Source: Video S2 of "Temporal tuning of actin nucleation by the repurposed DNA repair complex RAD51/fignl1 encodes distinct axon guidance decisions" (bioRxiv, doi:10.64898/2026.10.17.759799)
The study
The authors ask how mouse retinal ganglion cell (RGC) axons choose whether to cross the midline, and test what fignl1, an ATPase already known to depolymerise microtubules, does in their growth cones.

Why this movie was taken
It is part of the basic description of where fignl1 sits in living growth cones. Explants from E14.5 mouse retina, without the ventro-temporal part so that only contralateral RGCs remain, were electroporated, cultured and filmed by live TIRF (about 190 nm excitation depth, 100x objective). Three rows, one growth cone each: GFP alone (control, top), overexpressed fignl1-GFP (middle), and KI fignl1-GFP, a CRISPR/Cas9 knock-in tagging the endogenous protein (bottom). Left column: GFP channel in grey. Right column: merge of GFP (green) and LifeAct-mRuby (red, reports F-actin); overlap looks yellow. White arrows were added by the authors in the two fignl1 merges. Images were acquired every 1 s for 5 min; no clock is printed, and the file may not show every frame. A scale bar is drawn, but its length is not known here.

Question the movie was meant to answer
Where is fignl1 in the growth cone compared with F-actin and with GFP alone, and how does its distribution change over time?

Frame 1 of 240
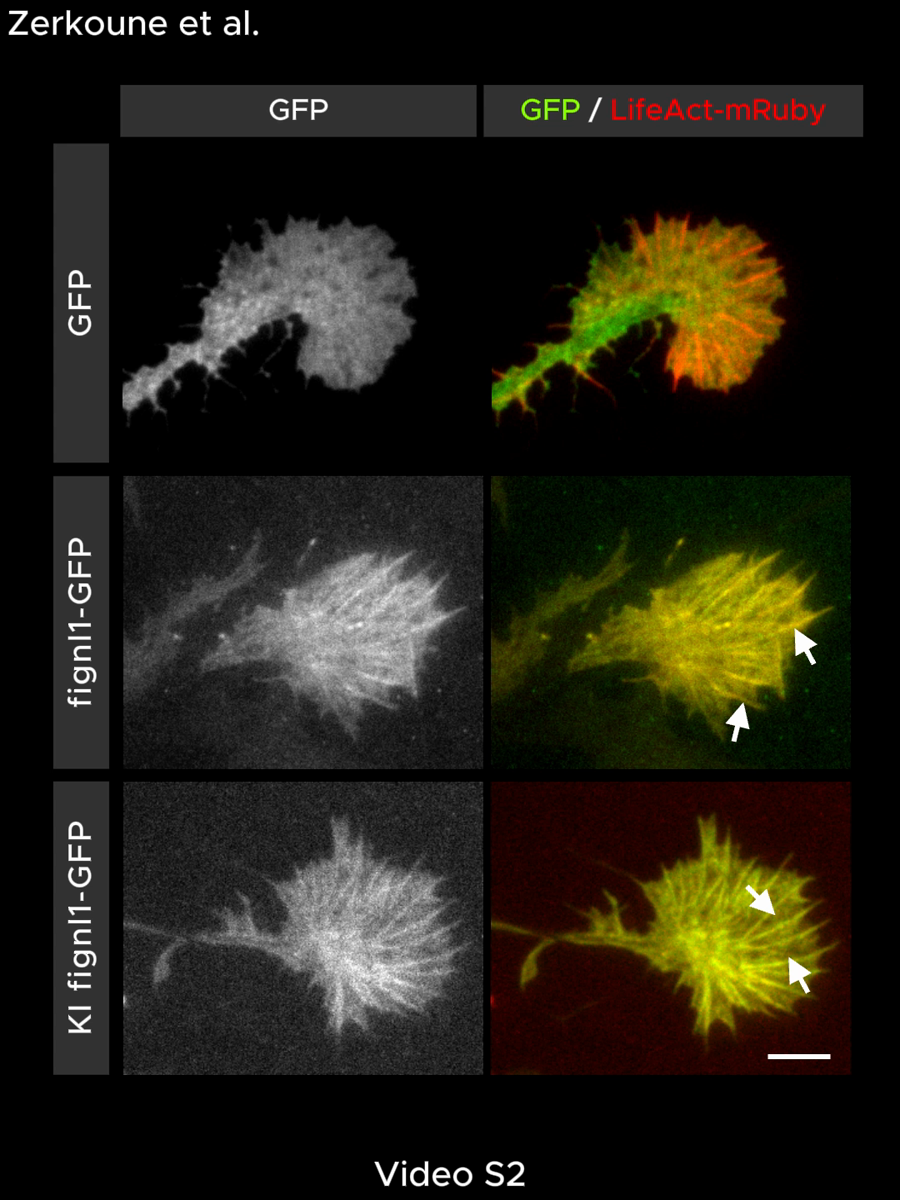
Each retinal ganglion cell axon ends in a growth cone, the motile tip that reads guidance cues and steers. In growth cones generally, microtubules occupy the axon shaft and central domain, and a few probe the periphery. There, F-actin forms radial filopodial bundles joined by a thin meshwork; polymerisation pushes the edge out while myosin and membrane tension drive the actin rearward. Fignl1 is known to depolymerise microtubules, so the experiment asks whether it sits only where microtubules would be or also within the actin-rich periphery, and whether it moves with that network.

All three growth cones are spread into broad fans with spiky margins, so their peripheral actin is well assembled. In the control, LifeAct marks radial bundles, whereas free GFP fills the cytoplasm as a mottled sheet whose fine texture follows LifeAct only loosely (correlation about 0.5). Fignl1-GFP instead forms radial ribs reaching into filopodia and follows LifeAct closely, overexpressed or knocked in (about 0.9 each), so overexpression alone probably does not create the pattern. The control's GFP-rich, LifeAct-poor axon shaft and its actin bundles without GFP ribs argue against strong bleed-through, at least at that cell's settings. In the knock-in merge the two markers seem drawn in each other's colour, so I take the GFP view as fignl1. Overlap does not prove actin binding: microtubules, unlabelled here, can run along the same bundles.

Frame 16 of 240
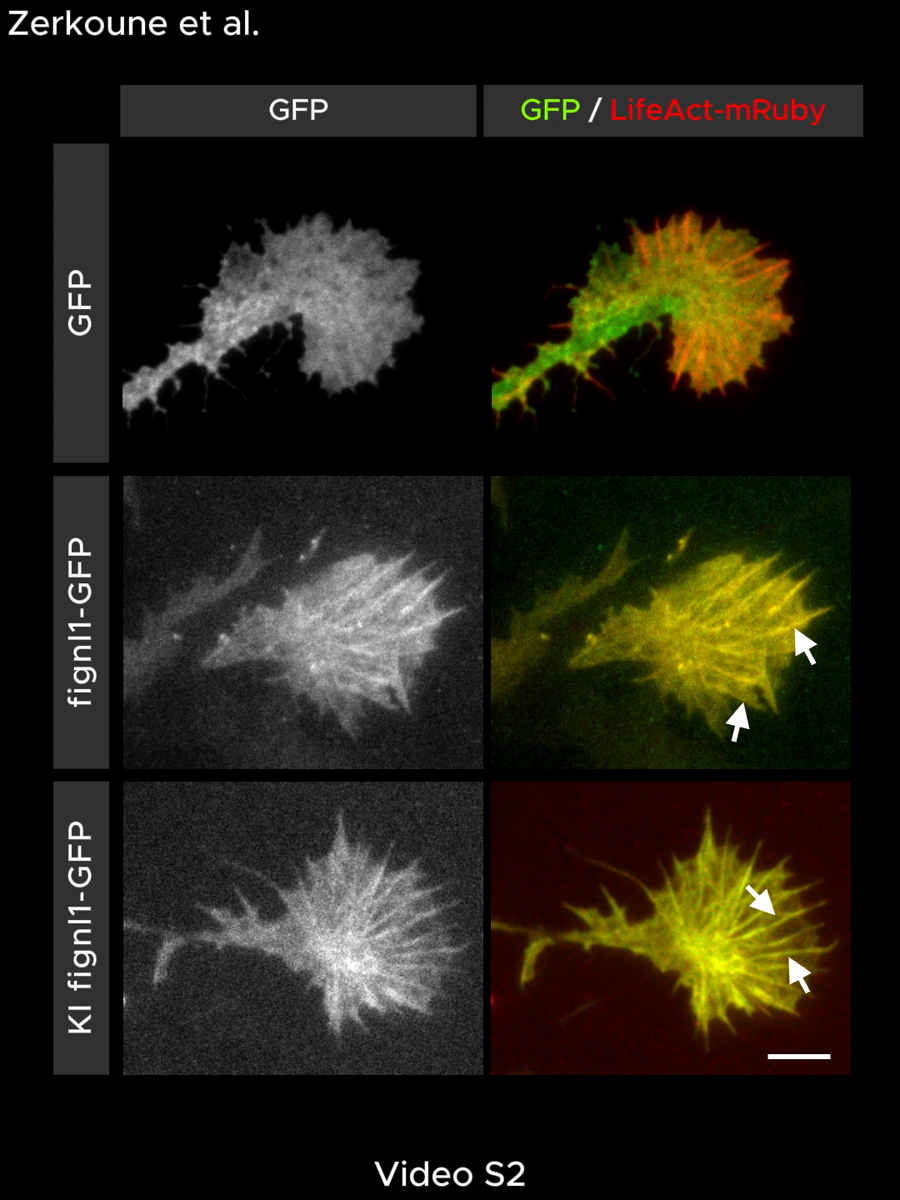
The growth cones convey their peripheral actin rearward, and fignl1 travels with it. In both fignl1 cones, brighter stretches of the ribs slide from the margin toward the core in fignl1 and LifeAct alike. The edge remodels on top of this flow. In the knock-in, the web between the two tips of a blunt protrusion drains, the tips draw together side by side, and they zip into one sharp filopodium. The overexpressing cone similarly opens a notch beside the lower arrow, leaving a rib as a free spike. Probably the meshwork between bundles is pulled rearward faster than it polymerises, while cross-linked bundles persist. The control advances its edge slightly and becomes more scalloped; its LifeAct also streams inward, but the mottled GFP mostly stays in place.

Tagged fignl1 therefore shares both the layout and the motion of the actin scaffold at both expression levels, which free GFP does not. Knock-in fignl1 also rises by roughly a tenth where the ribs converge, but LifeAct rises equally, as expected if flow delivers actin there; this is not recruitment of fignl1 alone.

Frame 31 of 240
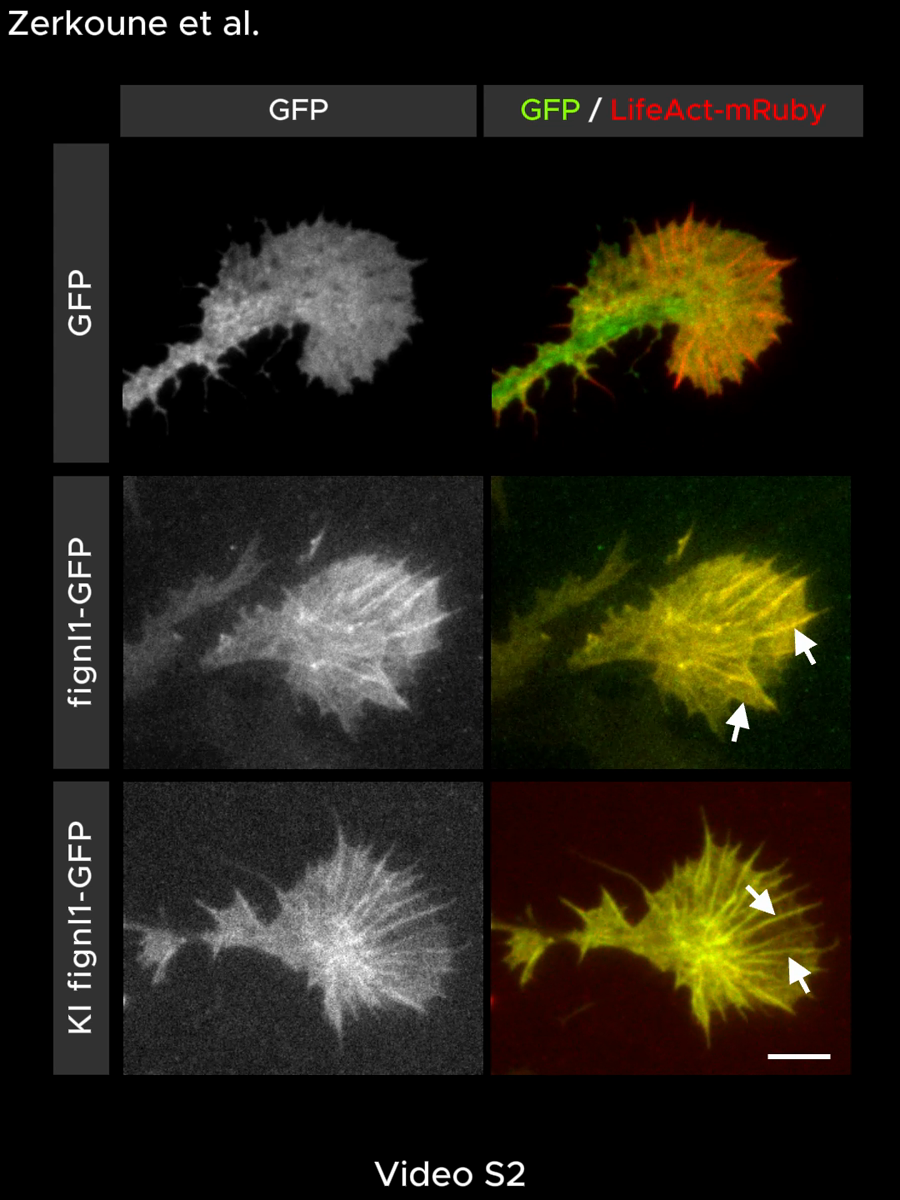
The two fignl1 growth cones now refill their margins, so the retreat of web between bundles was one phase of a reversible protrusion cycle. In the overexpressing cone, the notch by the lower arrow closes: the neighbouring ribs draw together and membrane fills around them, leaving one pointed, webbed protrusion. Its leading spikes also become partly embedded in advancing veil. The bundles probably swing sideways and merge while branched actin rebuilds the sheet. Fignl1-GFP and LifeAct stay brighter in the ribs than in the new veil, so thin membrane alone does not carry the pattern.

The knock-in axon also opens its side protrusions: a hooked branch widens into a small multi-tipped fan, and a second spiky web spreads just behind the growth cone. Both contain fignl1 and LifeAct, suggesting that endogenous fignl1 is present wherever actin-rich protrusions form, not only at the tip. The control's edge becomes smoother between fine LifeAct spikes, while GFP stays diffuse, without matching ribs.

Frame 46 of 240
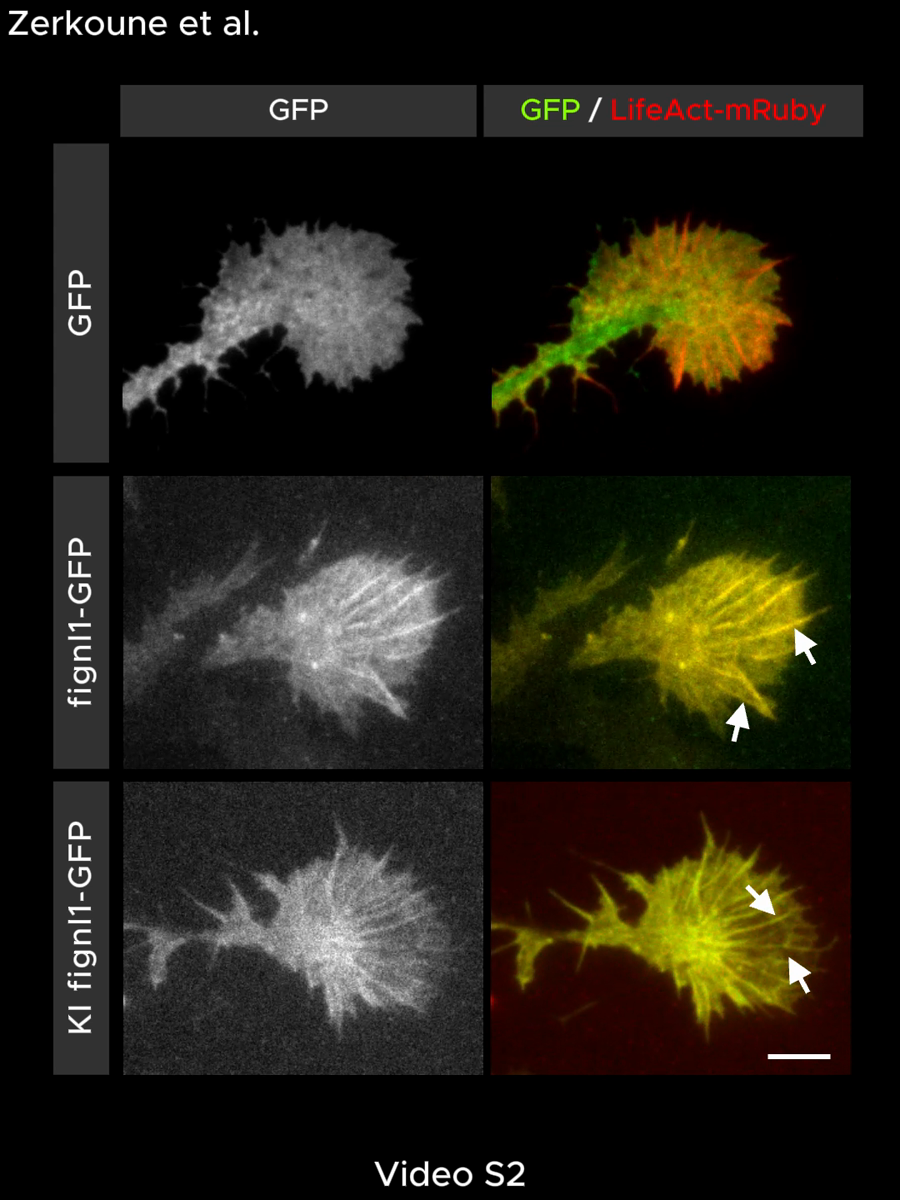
The growth cones run protrusion and retraction side by side, so each stretch of edge seems to be controlled locally. In the knock-in, a thin, dim veil holds the leading margin while the denser, rib-filled actin behind it keeps receding toward the core: fignl1 and LifeAct fall together over much of the forward fan. Probably new, sparse actin at the edge roughly balances rearward flow, which carries the older, denser network away. Along the axon the webs collapse: the small fan narrows to a forked stalk and the web behind the growth cone thins into separate spikes. Fignl1 stays in the surviving spikes, and its core signal shifts only slightly, so flow is not producing a large central accumulation.

In the overexpressing cone, the webbed protrusion at the lower arrow tightens around one thick, blunt rib, supporting lateral bundle merging, and fignl1 and LifeAct thicken together there. Near its centre one bright punctum holds its place while a second beside it slides toward the core and disperses, in both channels, so only the first seems uncoupled from the flow. The control also forms a few stout LifeAct bundles, yet GFP shows no matching ribs.

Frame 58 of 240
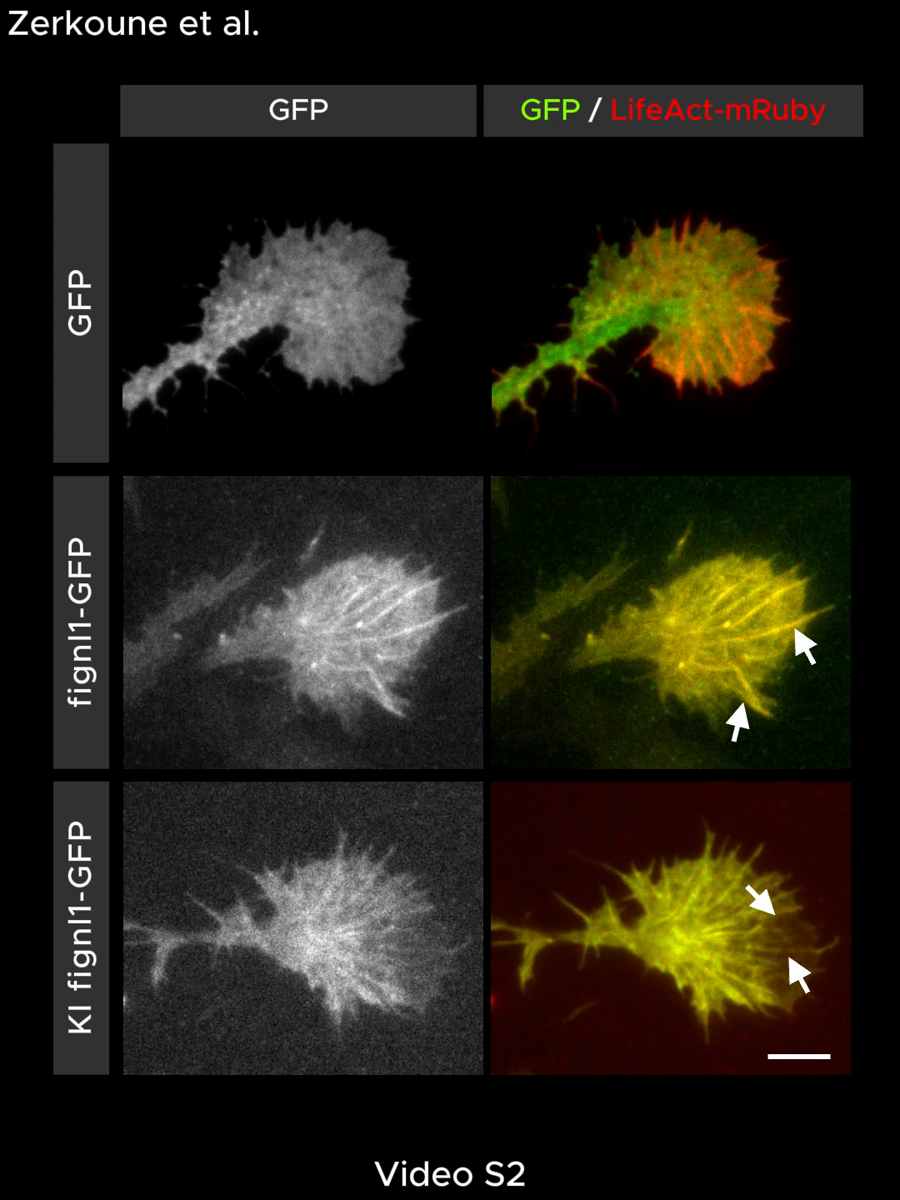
The knock-in growth cone goes on losing density from its leading periphery while its actin core persists. Fignl1 and LifeAct fade together in the outer fan near the arrows, each outer zone losing roughly a quarter to almost half of what it still had, and leaving a faint sheet with a thin, curved filopodium. This continues an emptying that has been moving inward from the edge since the start, at about the speed of the rearward-moving rib features. Flow that outruns dense assembly at the edge therefore explains most of it; bundle disassembly, or membrane lifting out of the TIRF field, may add to the last step. The core does not brighten to match: it dims slightly in both channels overall, more on its leading side, so the arriving fignl1 and actin are probably dismantled and released there.

The overexpressing cone instead extends the filopodium at the upper arrow, and its fignl1-labelled rib lengthens with it, continuous deep into the fan. The control gains more distinct LifeAct bundles along its lower flank and a spike near its neck, yet GFP stays diffuse there, so newly prominent actin bundles still do not draw free GFP into ribs.

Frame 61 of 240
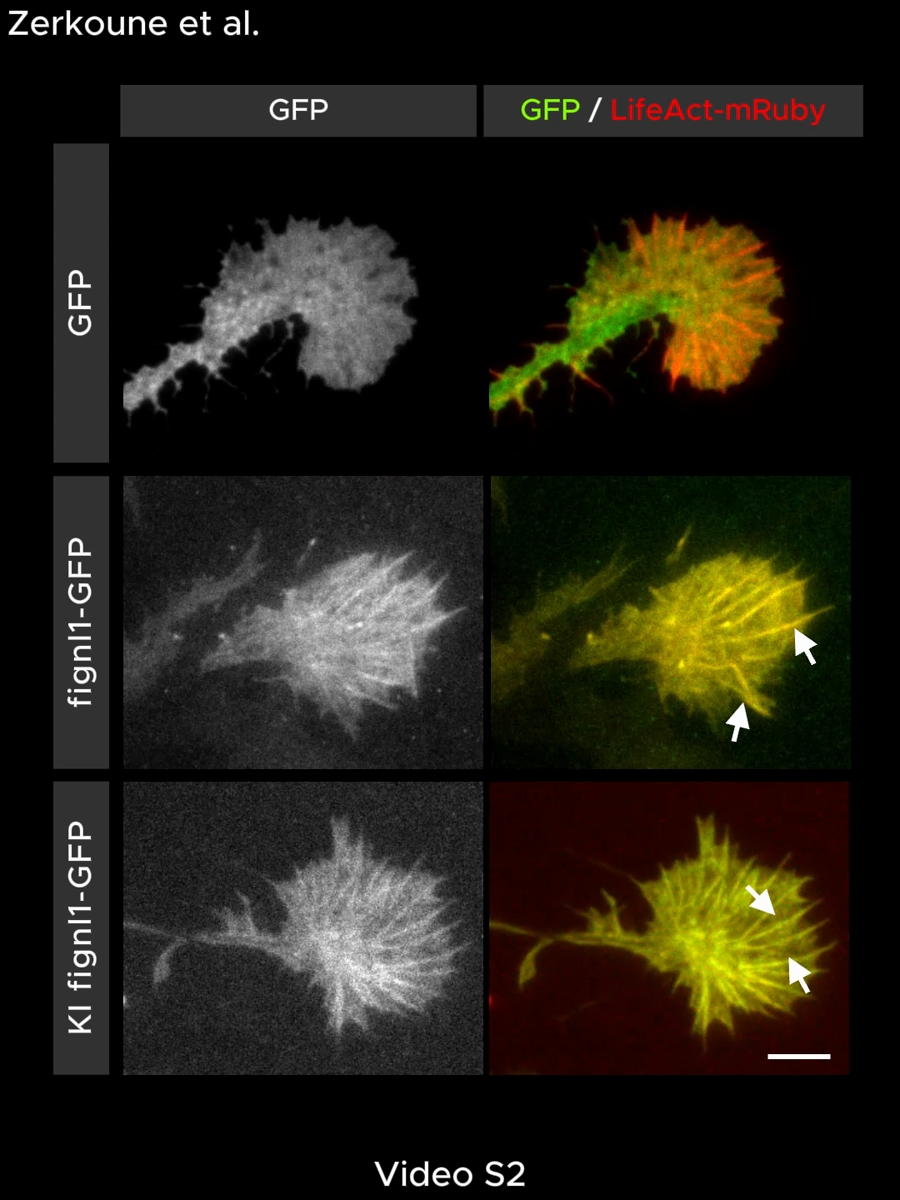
The growth cones show one last little-changed picture. Then all three fans appear to change shape in a single step, which most likely means the sequence has restarted, not that the axons have responded. Growth cones in separate cultures would not jump together. The knock-in also regains its starting anatomy at once: the blunt protrusion, the hooked axon branch and dense fignl1 ribs reaching the front. That is not regrowth. The overexpressing cone's two views matched picture for picture until now, but its GFP view has reset while its merge still shows the later thick rib, so they cannot be compared for colocalisation here.

One pass holds only 30 different pictures, each shown for two or three frames, so it lasts at least about half a minute at the stated 1 s acquisition and at most five. During it, actin features moved rearward about 0.8 scale-bar lengths in the overexpressing cone and 1.5 in the knock-in, and fignl1 moved at the same speed as LifeAct in each. Control LifeAct moved about 0.9, while most GFP texture stayed still. The net change in the knock-in fits this flow: its front lost most of its fignl1 and LifeAct together, while the core stayed dense.

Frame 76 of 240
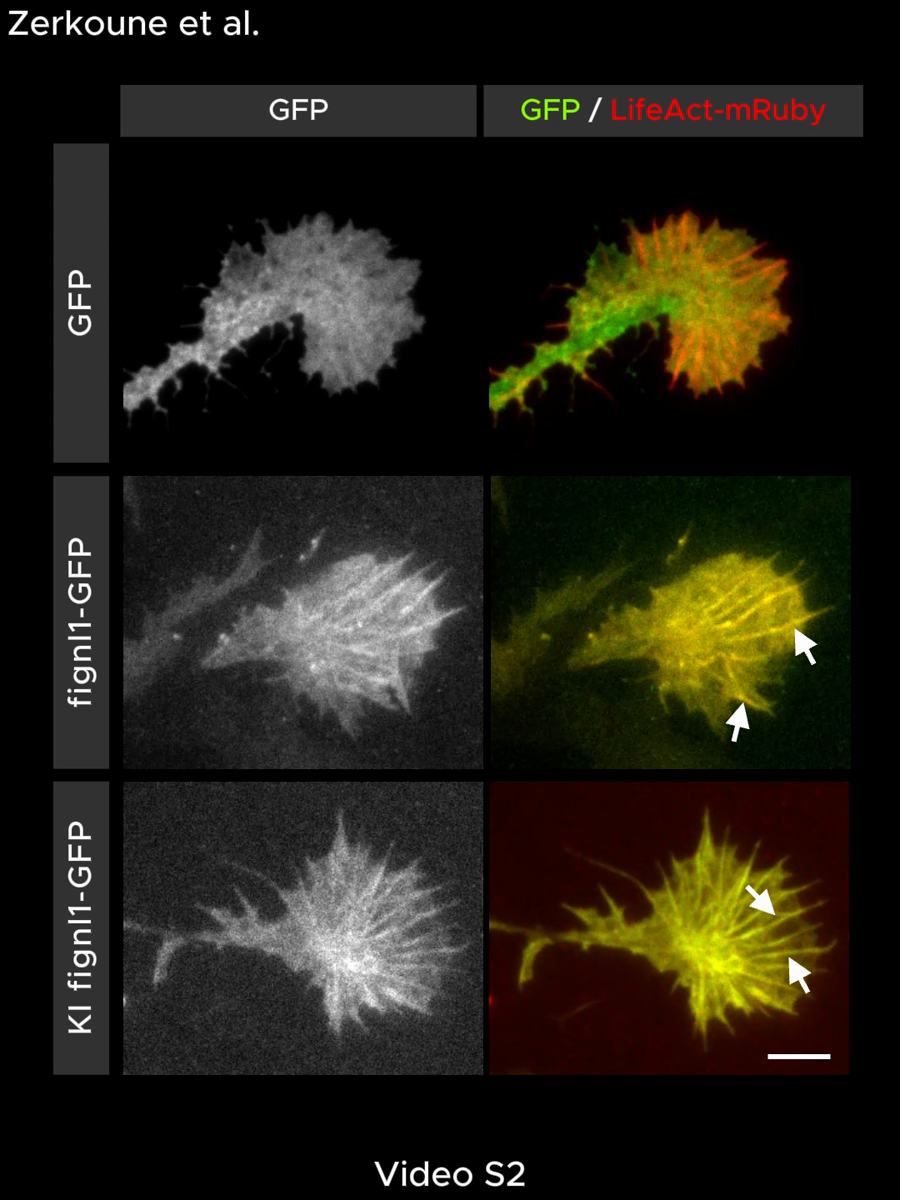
The knock-in and control growth cones are repeating the remodelling seen in the opening frames, which supports the restart reading, so their behaviour here is not independent evidence. The replay does clarify the order in the knock-in. Fignl1 and LifeAct rise together where the ribs converge over the same pictures in which the web of the blunt protrusion drains and its two tips zip together, so inward delivery of actin and loss of the web run in parallel. Meanwhile the axon neck widens into spiky webs, so the rearward flow must be balanced differently from place to place.

The overexpressing cone's merge still does not match its GFP view and continues its own sequence. There, the thick rib at the lower arrow, sharply bent at first, slides toward the core and straightens, its outer part thins, and its blunt end becomes more pointed. Both signals move inward together at about the flow speed, so the rib is being carried rearward rather than simply dissolving where it stood. Its bend fits compression on the way; filopodial bundles buckle where flow meets the central zone in Aplysia growth cones (PMC3281045).

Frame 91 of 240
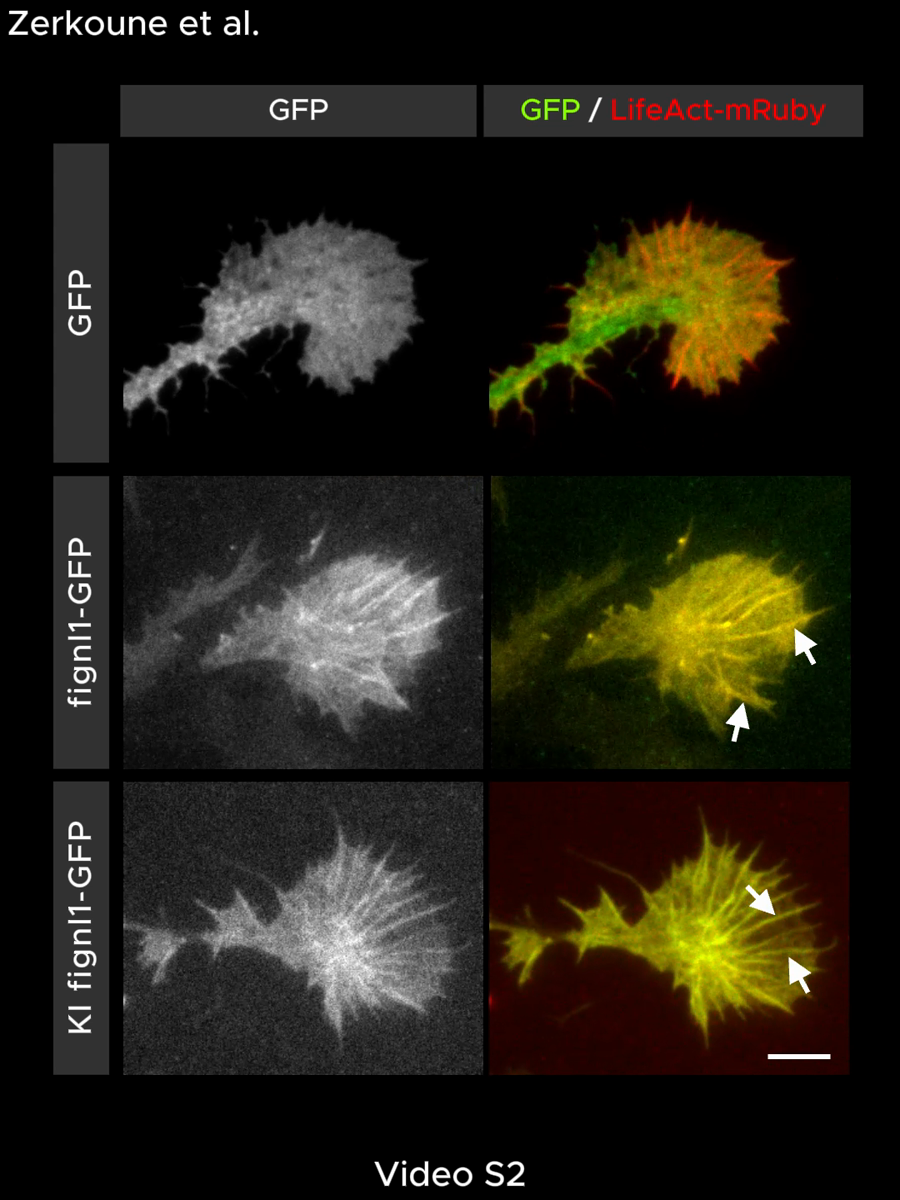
In the knock-in, the axon behind the growth cone is building its own small actin webs, and this second pass of the earlier sequence shows how. The hooked side branch first forks, then membrane fills between its tips until it is a multi-tipped fan. Nearer the growth cone, the spiky web broadens while the stretch separating it from the main fan narrows to a waist. Branched actin probably spreads the web while local tension thins the neck. Fignl1 and LifeAct are both present as the fork opens, with no obvious lag, so endogenous fignl1 seems to be part of the protrusion as it forms, rather than arriving once it is mature.

The overexpressing cone's merge remains out of step with its GFP view. In that merge, the bright part of the rib at the lower arrow keeps moving toward the core and spreads into thinner ribs, in both signals, leaving a dimmer flank behind it. The cone's overall fignl1 and LifeAct signals hardly change, so this is local transport and thinning rather than bleaching, and the filopodium at the upper arrow persists. The control repeats its smoothing, with GFP still diffuse between LifeAct spikes.

